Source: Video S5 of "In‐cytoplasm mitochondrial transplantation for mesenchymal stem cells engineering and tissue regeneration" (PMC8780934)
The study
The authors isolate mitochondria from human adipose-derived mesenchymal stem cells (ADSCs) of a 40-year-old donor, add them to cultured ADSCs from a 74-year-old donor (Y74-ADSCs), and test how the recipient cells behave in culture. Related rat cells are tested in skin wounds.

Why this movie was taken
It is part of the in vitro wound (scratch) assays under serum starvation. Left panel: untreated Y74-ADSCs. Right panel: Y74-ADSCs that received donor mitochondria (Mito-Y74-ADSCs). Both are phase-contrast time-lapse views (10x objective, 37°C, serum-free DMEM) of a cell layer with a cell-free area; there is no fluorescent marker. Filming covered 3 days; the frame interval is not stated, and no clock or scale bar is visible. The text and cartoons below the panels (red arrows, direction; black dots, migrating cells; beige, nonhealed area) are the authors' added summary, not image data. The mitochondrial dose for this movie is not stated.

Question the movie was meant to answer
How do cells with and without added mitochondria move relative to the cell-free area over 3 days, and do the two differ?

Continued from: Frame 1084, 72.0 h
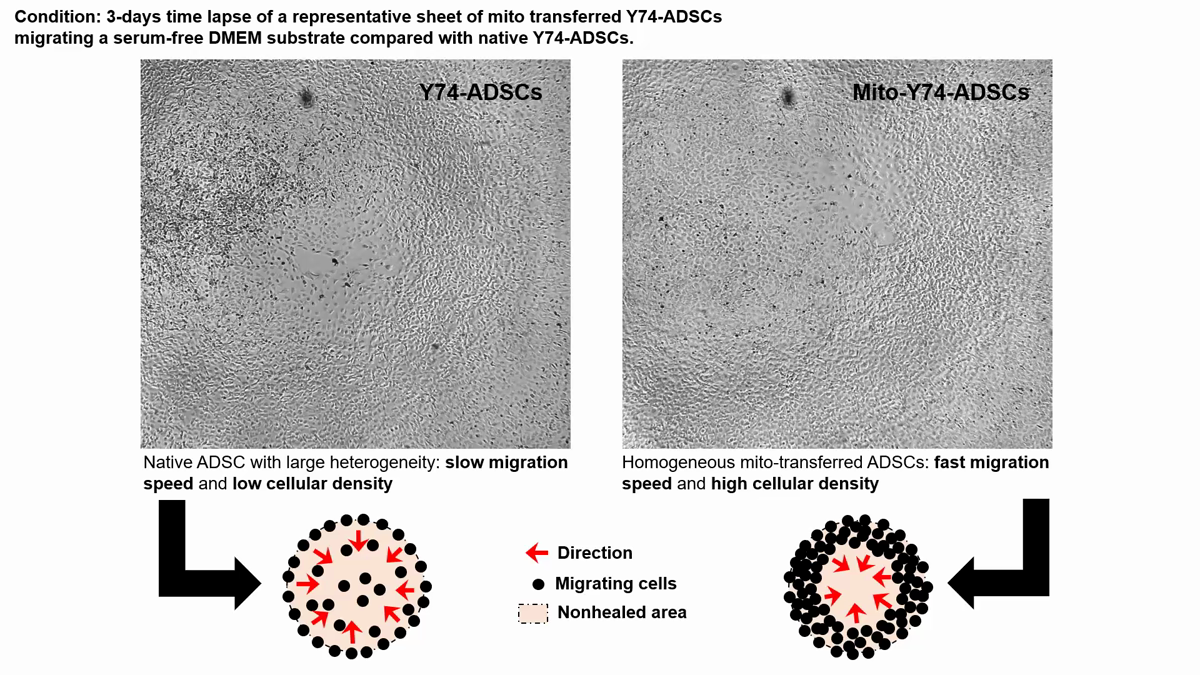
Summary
Mesenchymal stromal cells that lose contact on one side normally polarise, push out actin-driven protrusions and crawl into free substrate, with little help from division when serum is absent. Both aged populations behaved this way. The panels played one after the other, so labelled hours are playback times, not shared culture times.

Untreated cells moved from 0 to about 36 h. Their rim turned ragged by 9.2 h, individuals scattered inward by 18.3 h with just under half of the gap still bare, and thin cover filled all but about 4% by 32 h. At about 35.1 h a cell spanning the last strip snapped back and the strip reopened slightly. Dark, compact cells persisted beside the gap.

Mitochondria-treated cells began moving at about 36 h. Their rim advanced fairly continuously to 47.3 h, then loosened by 56.4 h as elongated cells broke away. By 72.0 h scattered cells from all sides filled the gap except for about 3%, in small patches near its middle. Neither population closed its gap completely. Adhesion, tension and energy supply were not visible, so mechanisms remain inferred.

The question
The movie answers the question partly. Both populations moved into the cell-free area, the untreated cells between 0 and 36 h and the treated cells between 36 and 72 h, largely as separate, scattered cells.

Measured from each start, the treated cells led early: half of the gap was covered after about 10 h of playback, against about 15 h for the untreated cells. At 18.3 h of playback about 26% was bare in the treated gap and 46% in the untreated one. By about 30 h the two were level, and they ended alike and sparse. Elsewhere, bone marrow stromal cells given isolated mitochondria migrated faster and made more ATP (PMC7318752), and uncoupling mitochondria slowed stromal-cell wound closure (PMC6679573), so an early benefit is plausible. One field per condition, unequal starting density, changing contrast and unconfirmed frame timing prevent attributing the lead to mitochondria.

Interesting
First, a thin untreated cell spanning the last bare strip let go within one step at about 35.1 h, and the clearing then widened for an hour. I am confident of the recoil; contractile tension is the likely cause but was not measured. Laser cutting, actin and myosin imaging or myosin inhibition would test it.

Second, dark, compact cells became more conspicuous in the untreated sheet over its first 2 to 3 h, but roughly halved in the treated sheet over its first 2 h, although both images brightened similarly. Mitochondria might support spreading or survival under starvation, but starting density and focus could also differ, so confidence is low. Viability dyes, caspase reporters and fixed-focus imaging could separate these explanations.

Third, the dense layer right of the treated gap kept its edge from about 56 to 72 h while individuals left it and covered that side. Contact with neighbours may hold the packed cells back. The fixed edge is fairly certain, its cause is not. Controlled density gradients and tracked, labelled nuclei would test this.

